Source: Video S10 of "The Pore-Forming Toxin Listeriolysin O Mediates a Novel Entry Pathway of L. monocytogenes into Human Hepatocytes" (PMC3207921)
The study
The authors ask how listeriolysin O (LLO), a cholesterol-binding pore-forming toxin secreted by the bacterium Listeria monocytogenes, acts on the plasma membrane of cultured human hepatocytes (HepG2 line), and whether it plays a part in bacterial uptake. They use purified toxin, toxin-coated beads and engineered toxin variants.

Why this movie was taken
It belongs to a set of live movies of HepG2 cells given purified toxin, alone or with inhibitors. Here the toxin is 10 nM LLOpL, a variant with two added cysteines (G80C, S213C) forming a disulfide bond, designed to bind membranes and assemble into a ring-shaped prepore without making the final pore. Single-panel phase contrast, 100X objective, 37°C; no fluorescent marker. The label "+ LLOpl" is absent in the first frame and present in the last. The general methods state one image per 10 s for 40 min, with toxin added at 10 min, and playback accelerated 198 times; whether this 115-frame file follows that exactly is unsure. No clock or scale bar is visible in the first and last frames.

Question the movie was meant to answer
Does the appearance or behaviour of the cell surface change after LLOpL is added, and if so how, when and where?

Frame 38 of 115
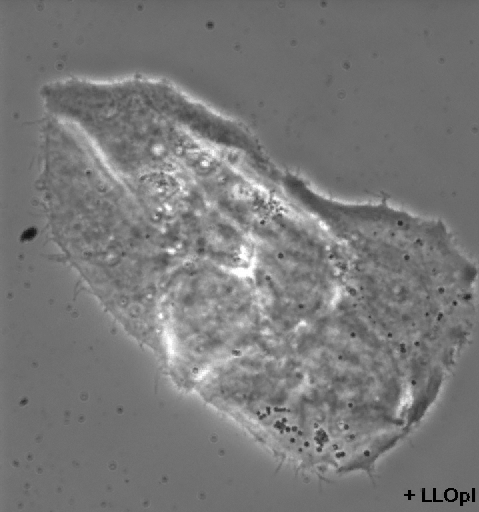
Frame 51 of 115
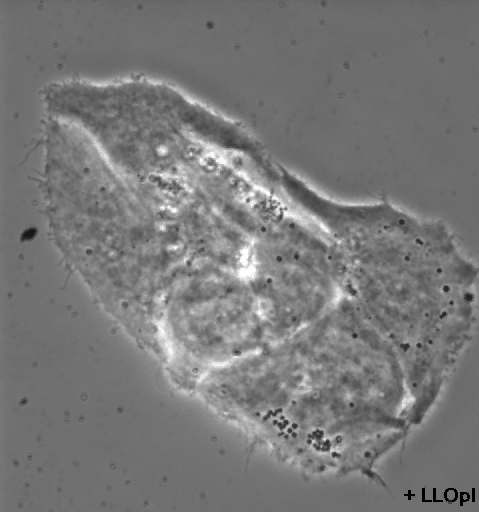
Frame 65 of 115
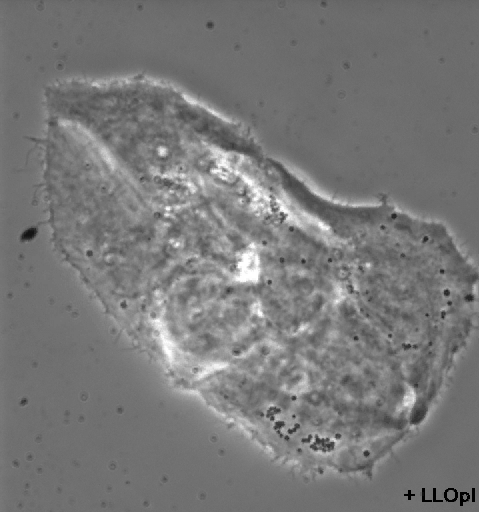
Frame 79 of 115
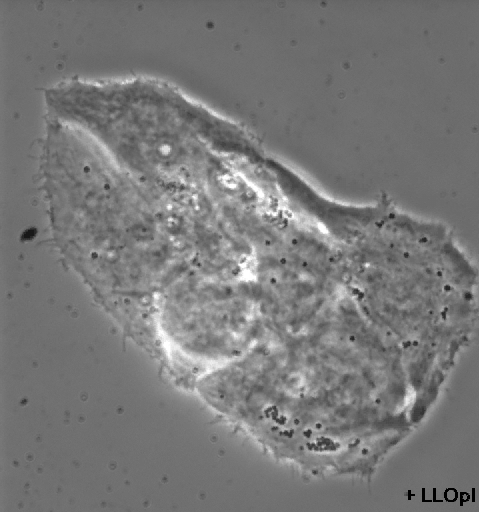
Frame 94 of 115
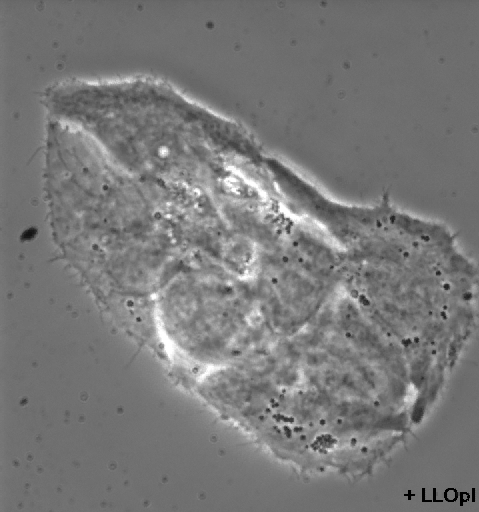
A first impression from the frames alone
A junctional lamella tip stays put through baseline, then creeps steadily along its neighbour after toxin. In frames 1-36 the dark lamella tip stays in nearly the same place, carrying a changing cluster of spikes (clearest in frames 23-33). From about frames 43-46 it lengthens up and left along the upper cell's border. By frames 79-115 it forms a thin dark strip that appears to cross or tuck against that border, and the spikes at the old tip are gone. Most free-edge changes in this movie reverse, but this one looks sustained in one direction. It could be one hepatocyte crawling under or over another, or the junction zippering along a contact. The start follows toxin addition with a delay, but a single field cannot show cause. A margin-averaged measure of movement would largely miss it.

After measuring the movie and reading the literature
One cell edge bridges a notch, then stops
In one place in one movie, about five to six minutes after a non-pore-forming toxin variant was added, one liver cell pushed a thin edge about 4 micrometres along its neighbour, partly filled a small notch between them and stopped; with no control to compare, ordinary edge movement is the likeliest reason.

The deciding tests are missing: one LLOpL movie, one event, no buffer control in normal medium, no membrane or actin label. What follows describes a real movement whose cause is untested.

At the upper margin of this HepG2 island two cells meet in a shallow notch spanned by a thin pale bridge. The right-hand cell ends there in a dark, thick tip. The first reader saw this tip stay put, then creep along its neighbour after LLOpL. The movement is real; the description needs two changes.

First, it is a step, not a steady creep. The thick tip sits near 87 px in frames 32-47, slides to 81, reaches about 61 by frame 68 and stays there. The notch edge, measured against flanking margin, moves 0.42 px per frame in frames 49-70 and is flat afterwards. At an inferred 0.16 um per pixel and 20 s per frame this is about 4 um in about 7 min, starting 5-6 min after toxin. Of 56 margin directions, five moved outward by more than 5 px after frame 47; three are this notch and two are unreliable readings.

Second, baseline was not idle. In frames 8-20 a thinner, fainter dark strip crossed the same gap and withdrew. The free edge did not advance with it, so calling it an earlier attempt is interpretation. The later advance followed a spike-like process at frames 48-50 and ran along the outer side of the old bridge. It stopped where it met the upper cell's dark lamella, leaving a pale seam. Butting contact explains this at least as well as overlap.

Artefacts were tested. The debris proposed for alignment is dirt in the light path. Cell landmarks show a rigid jump at frame 31, about 5 px along the border, which accounts for most of the shift at toxin addition but not the later 26 px. Focus varied most while the tip stood still and was smooth while it moved.

None of five other movies shows a matching step, but only two have a comparable notch. With nearly three times more recording after toxin than before, a single event would usually fall after it. The paper cites this movie only for the absence of ruffling, which a slow local step does not contradict. Non-lytic pneumolysin mutants leave astrocyte shape unchanged. Protrusion at contact ends is well described, nearest in zebrafish endothelium.

Best judgement: ordinary edge protrusion into a concave notch. A trigger by liquid addition or by pore-free toxin is not excluded.

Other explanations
(a) Slow protrusion caused by LLOpL without pores, about 12%. For: follows addition by 5-6 min, sustained, flat tip before. Against: a strip crossed the gap before toxin; movement local to one notch; authors report no ruffling with 0.5-50 nM LLOpL. Needed test, buffer control: cannot be run.
(b) Triggered by liquid addition (flow, temperature, the frame-31 jump), about 13%. For: island and focus jump at frame 31; the notch edge is about 3 px further out in frames 37-48 than in baseline. Against: the main step begins 17 frames later. Needed test, buffer addition: cannot be run.
(c) Focus or drift artefact, under 3%. Tests run: the focus index varied 13.7-22 in frames 31-47 while the tip stayed at s=83-90, and was smooth (about 16-19) in frames 50-70 while the tip travelled about 20 px; drift checked with cell landmarks and flanks.
Remainder: other or unknown.
Separate question of geometry, for any cause: crawling over or under against butting contact. For overlap: strip on outer face of the pale bridge. For butting: the seam stays put after frame 68. Phase contrast cannot settle it; I favour butting, about 70:30.

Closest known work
Nearest opened: PMC6119192 (opened in part): junction-based lamellipodia at the ends of elongating endothelial junctions in zebrafish; oscillating protrusions, median about 6 min, cells moving over each other. Same: protrusion at a contact end, minute scale. Differs: endothelium in vivo, labelled, many events. Left as new: only that one such event is seen in HepG2 after a prepore-locked toxin, with no link shown.
PMC3207921 (source, opened in part): same movie, reports no ruffling; does not mention this step in the passages read.
PMC10173786 (opened in part): Arp2/3-dependent lamellipodia-like protrusions at MDCK junctions. Differs: submicrometre folds inside junctions, not a free-edge notch.
PMC3210454 (opened in part): non-lytic pneumolysin mutants bind but do not change astrocyte shape; weighs against (a). Differs: other toxin and cells.
Not opened, abstract openings only: PMC12527913 and PMC3994776 (curvature-dependent gap closure; actin cable and filopodia in wound sealing), PMC4167701 (filopodia and lamellipodia).

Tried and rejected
Aligning to 'fixed debris', as the first reader suggested: rejected. The black speck is within about 2-3 px of the same position in the main and four other movies, so it is dirt in the optics or camera; its zero drift says nothing about the stage. Cell landmarks and flanking margin used instead; some landmarks matched poorly (left mid edge, bright centre) and were not relied on. Mask centroid: too noisy. Halo-end and strict-threshold tip trackers: unstable. Thin-tip tracker: jumps between about 74 and 90 in frames 21-29 and fails intermittently from frame 48, completely after about 66, so used only for baseline. Fixed-line kymographs of S1, S6, S8 gave no step; lines hand-placed. In S1 the dark content beside the notch retreated rather than advanced. Repeated frames: none. All measures were chosen after seeing the event, so their contrast before and after is descriptive, not a significance test.

